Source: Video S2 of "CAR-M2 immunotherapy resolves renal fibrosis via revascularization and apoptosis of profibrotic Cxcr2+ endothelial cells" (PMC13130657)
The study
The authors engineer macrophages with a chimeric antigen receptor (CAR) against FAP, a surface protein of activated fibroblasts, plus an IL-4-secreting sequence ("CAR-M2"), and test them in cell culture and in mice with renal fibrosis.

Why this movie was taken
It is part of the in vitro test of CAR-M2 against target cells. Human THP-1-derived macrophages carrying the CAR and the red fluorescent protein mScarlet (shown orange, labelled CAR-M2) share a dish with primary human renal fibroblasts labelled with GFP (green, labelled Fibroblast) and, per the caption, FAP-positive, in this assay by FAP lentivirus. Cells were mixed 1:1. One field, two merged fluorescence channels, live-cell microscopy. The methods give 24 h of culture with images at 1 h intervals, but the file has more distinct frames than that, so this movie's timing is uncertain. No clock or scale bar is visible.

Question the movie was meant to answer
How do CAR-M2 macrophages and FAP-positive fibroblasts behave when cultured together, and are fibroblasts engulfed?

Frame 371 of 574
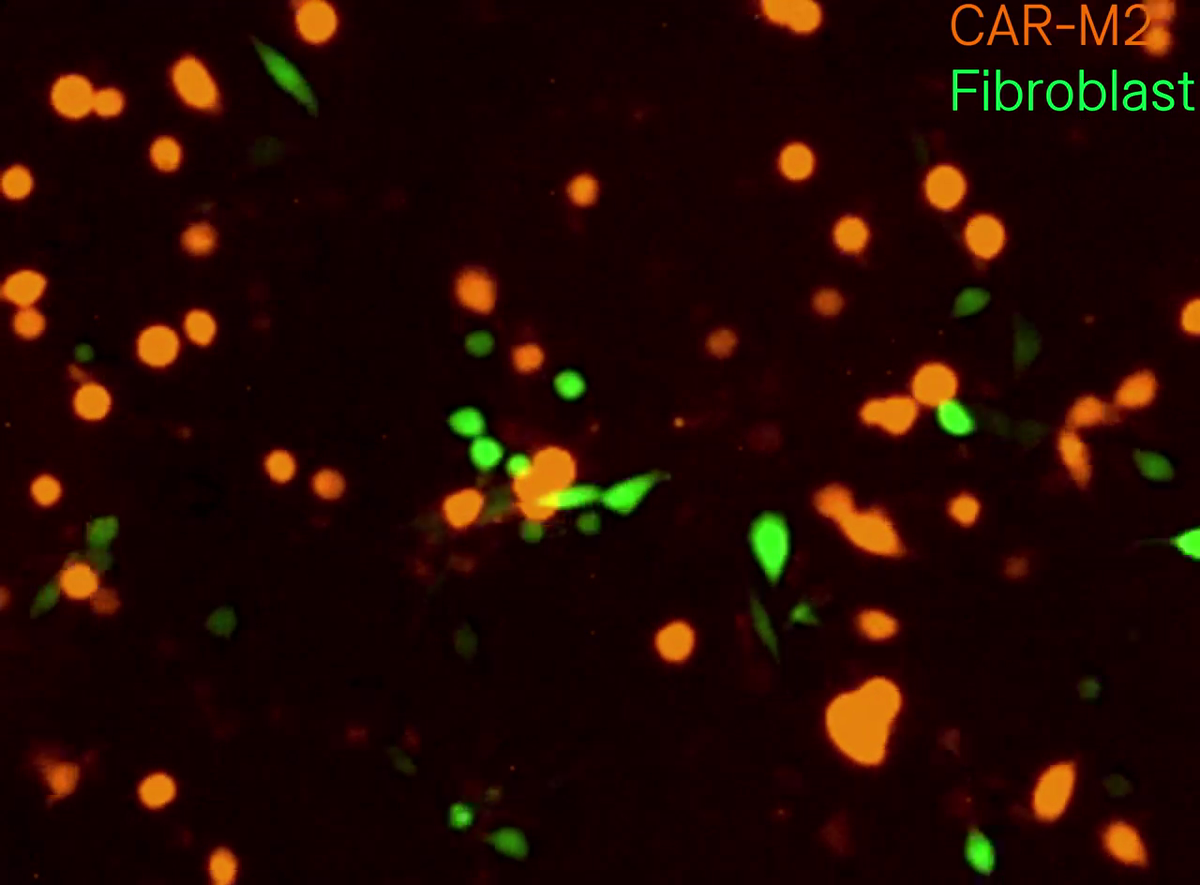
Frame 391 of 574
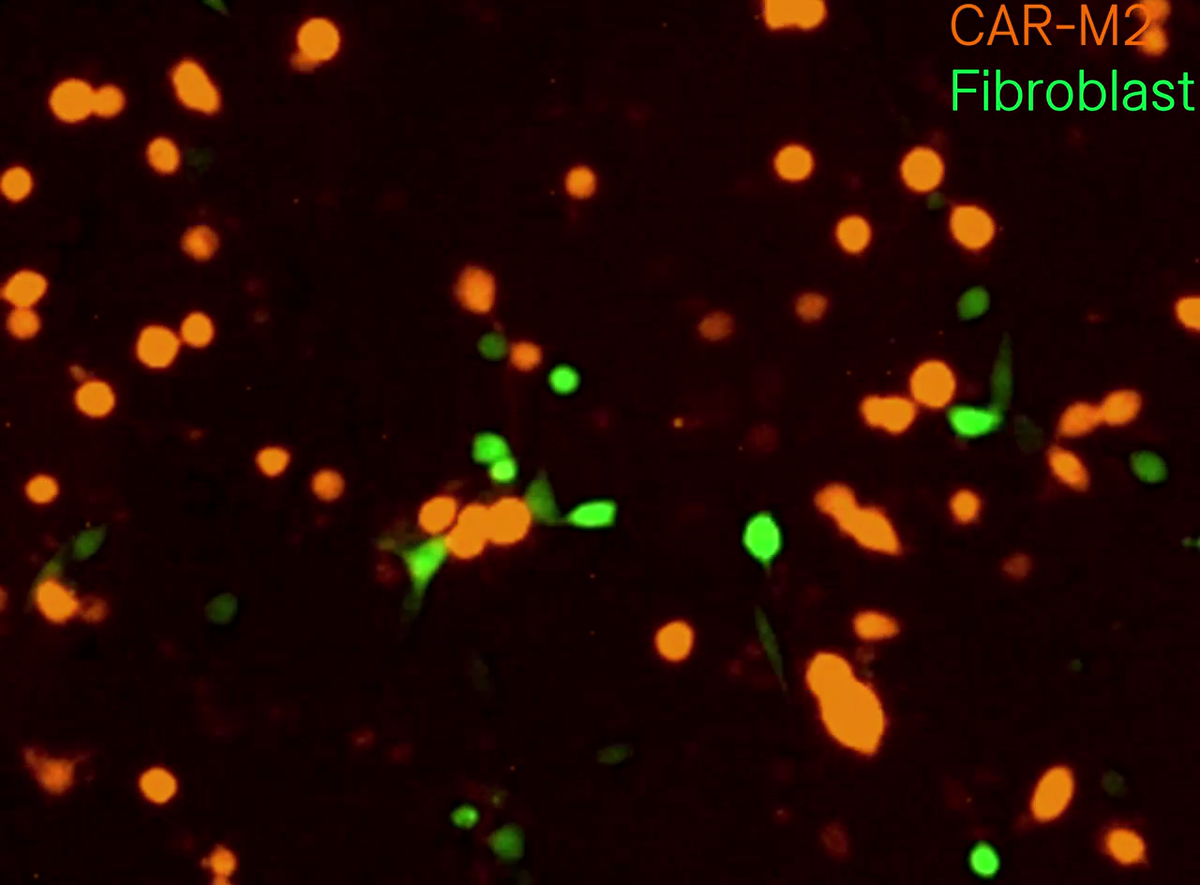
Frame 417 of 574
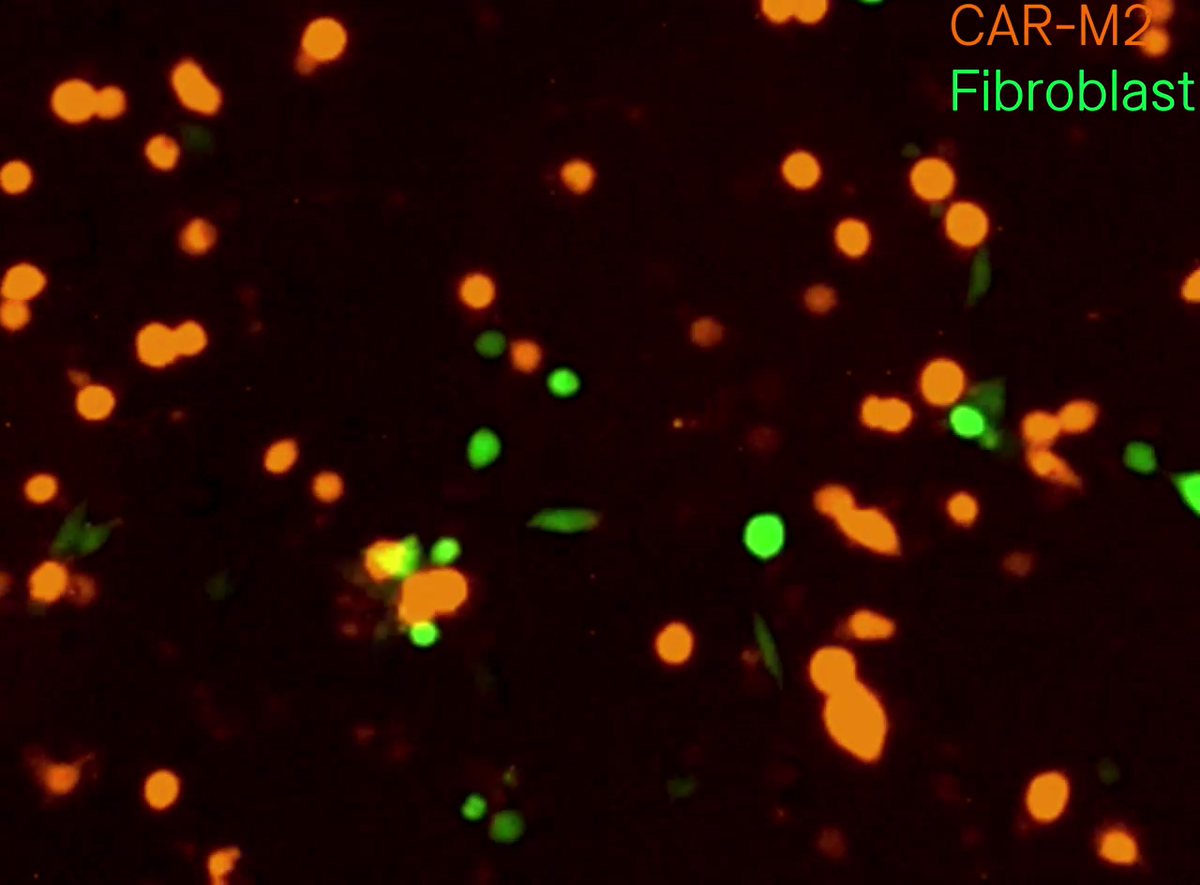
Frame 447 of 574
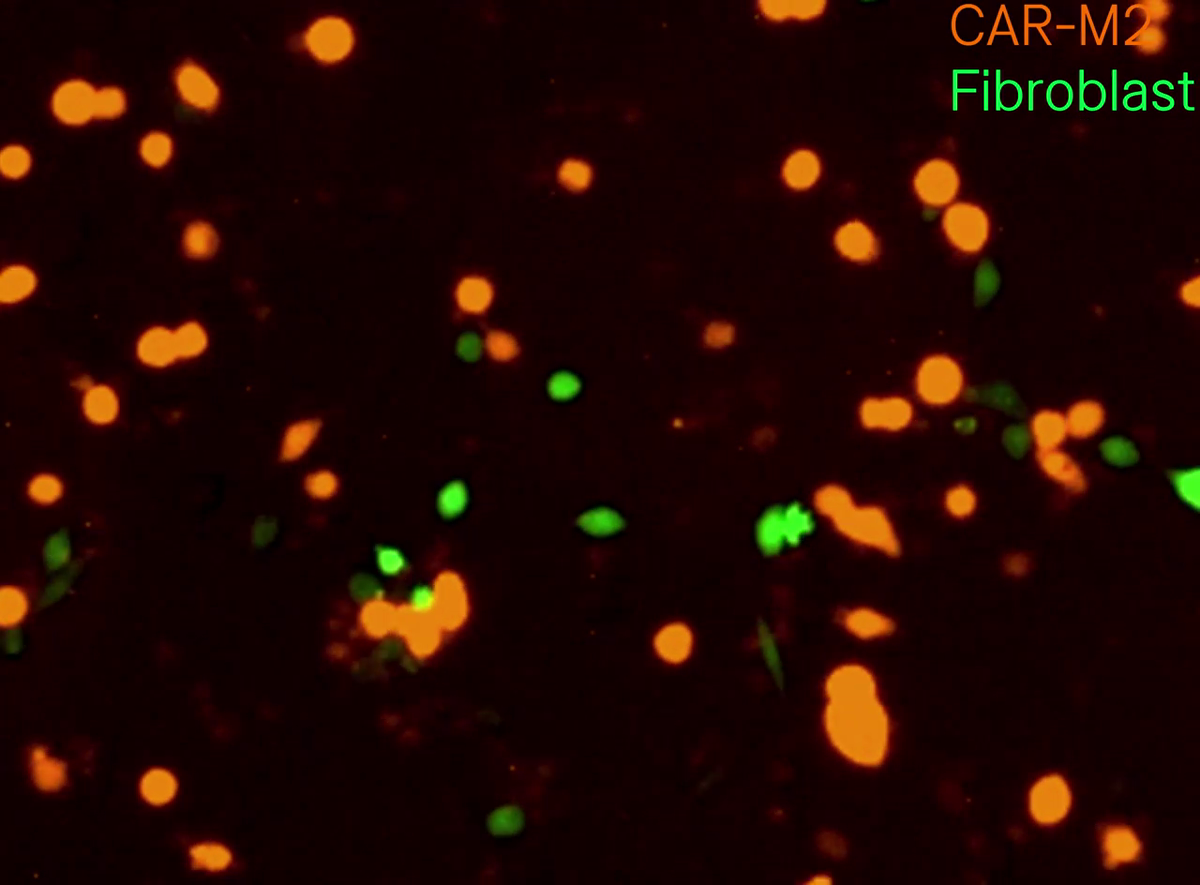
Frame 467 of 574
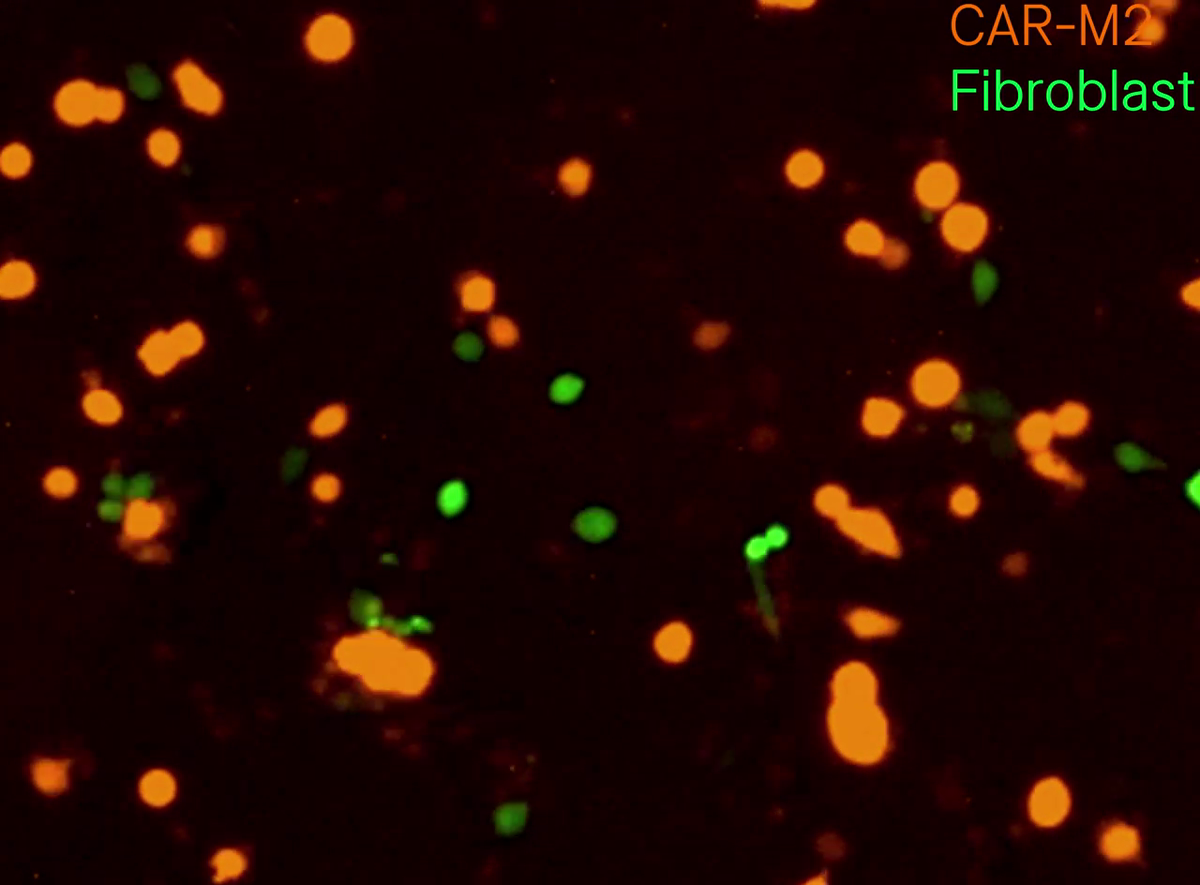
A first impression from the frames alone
The macrophage knot relocates as a compact group while isolated macrophages barely move. Several knot macrophages merge outlines around frames 369-396. They then shift together toward the lower left by roughly a quarter of the field width by frame 571, shedding one member near frame 490. Nearby single macrophages and the giant cell stay close to where they were, so stage drift cannot explain the move. The notes treat the knot's shifts as local rearrangement rather than sustained travel. It also moves away from several bright fibroblasts left above it, so it is not simply chasing the brightest targets. Collective motility after target contact, traction on fibroblasts caught beneath, or chemotaxis to dying material are all guesses.

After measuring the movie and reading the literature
A macrophage clump travels while neighbours stay put
In one dish of engineered macrophages and fibroblasts, one clump of roughly four macrophages crept together across about a quarter of the field while none of 34 other tracked macrophages went even a third as far, but this single movie does not show why.

What cannot be tested comes first. There is no nuclear label, no movie without CAR, IL-4 or FAP, and only one travelling knot, so cause is open. The one internal test of contact-driven motility failed.

The travel itself is real. After frame 368 the central lump of red macrophages moves 329 px down and left, 27% of the field width and about 7.5 cell diameters, after removing drift of 12 px or less. Of 47 other red objects at frame 368, 34 could be followed to the end: 0 of 34 moved more than 100 px, 29 moved 30 px or less, and the furthest moved 88 px. Red area in the knot and its satellite stays roughly constant. One satellite joins, separates, rejoins and is left behind near frame 488, and no other macrophage is seen to enter. The first reader's refutation tests, turnover and flow of the whole layer, therefore do not refute it.

The broader contrast, that groups travel and single cells do not, does not hold. Eight of the 34 cells were touching another macrophage; 2 of 8 moved more than 50 px, and their median was 21 px against 14 px for solitary cells. Those two are a right-edge pair whose third neighbour stayed in place; an earlier draft wrongly called them a travelling trio. The giant cell barely moved.

Does touching fibroblasts make macrophages move? Across tracks, yes by association (0.37, CI 0.21 to 0.52). But the association shrinks to 0.14 (-0.03 to 0.31) without the three fibroblast-rich areas, and only 13 of 27 cells moved more when green was near them than when it was not. The knot does not head for visible green, and dim debris was not enriched where it paused. In the first two bursts a fibroblast slides across the knot in the direction of travel, which suggests shared traction, but the third burst leaves the visible fibroblasts behind.

The most economical reading is that cells stuck together, perhaps partly fused, are carried as one body by one or more motile members. Adhesion is inferred from merged outlines in a clipped channel.

The paper uses the movies for phagocytosis and fibroblast loss. Figures 1, S1, S2 and S7 and the text passages read show no macrophage tracking. The second co-culture movie shows no comparable travel but is a weak test. CAR-macrophage motility and fibroblast pulling on macrophages are published; a limited search found no travelling CAR-macrophage clump. It is a sound observation of one event, modest in interest.

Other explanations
1. Contact with fibroblasts switches on motility. FOR: outside the knot, rank regression links green contact with movement, 0.37 (95% CI 0.21 to 0.52; 81 tracks); still 0.33 without the right-hand group and 0.31 without the central area. AGAINST: without all three fibroblast-rich areas it falls to 0.14 (-0.03 to 0.31); and within the same track, only 13 of 27 are faster when green is near (median difference -0.9 px, p = 0.43). Movement is not aimed at green. So the association may be one of place or cell type. About 18%.
2. A single fused IL-4-type giant cell that migrates. FOR: outlines stay merged; IL-4 drives macrophage fusion (abstracts). AGAINST: rearranging lobes and a satellite that separates twice; the other giant cell moves 4 px. No nuclei visible. About 12% for the whole lump; partial fusion is included in the best reading.
3. Passive traction by fibroblasts throughout. FOR: bursts 1 and 2. AGAINST: burst 3 goes away from visible green, and no bright green is detected within 90 px after 493. About 10%.
4. Chemotaxis to debris or dying cells. FOR: dim specks to the lower left. AGAINST: pre-travel dim red at both stops was at the 3rd-4th percentile of the field; the test misses dim green and moving debris. About 8%.
5. Drift, whole-layer flow or turnover: excluded by measured drift, 34 tracks and area. About 2%.

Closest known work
Nearest opened: PMC13669678 (passages), live tracking of CAR macrophages with leukaemia cells; velocity falls after CAR mRNA transfection. Same: CAR-macrophage motility in co-culture. Differs: single cells; no travelling group in the passages read.
PMC6478854 (passages): contracting myofibroblasts attract macrophages through collagen, and macrophages can be dragged with their matrix. Same: fibroblast force moving macrophages. Differs: collagen gel, movement toward the fibroblast, no group.
PMC11498225 (passages): touch of IL-4/13 macrophages triggers fibroblast contraction, and many macrophages cause fibroblast detachment. Differs: no macrophage travel.
PMC4675895 (opened by keyword, no motility match): IL-4 giant cells; bears only on the fusion rival.
PMC13117700 (abstract only): phagocytic membrane extension is coupled to migration of single macrophages. PMC13626474 (abstract only): model of collective immune-cell migration.
Left as new: one example of a small CAR-macrophage clump travelling as a unit past nearly still neighbours. Cause not shown.

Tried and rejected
Contact-driven motility as main explanation: dropped after 13 of 27 within-track and the loss of significance without the fibroblast-rich areas. Travelling right-edge trio: withdrawn; two cells moved 82-88 px, the third stayed. Grouping as the cause: 2 of 8 touching cells over 50 px. In frames from 368 the red-neighbour coefficient was 0.21 (0.01 to 0.40), slightly in favour of grouping, and green 0.27 (-0.02 to 0.56), from only 10 windows with green. Debris attraction: no enrichment at the stops. Chasing visible green: cosines near zero or negative. Turnover and drift: rejected. Absolute speed not calculated: no time base or scale.

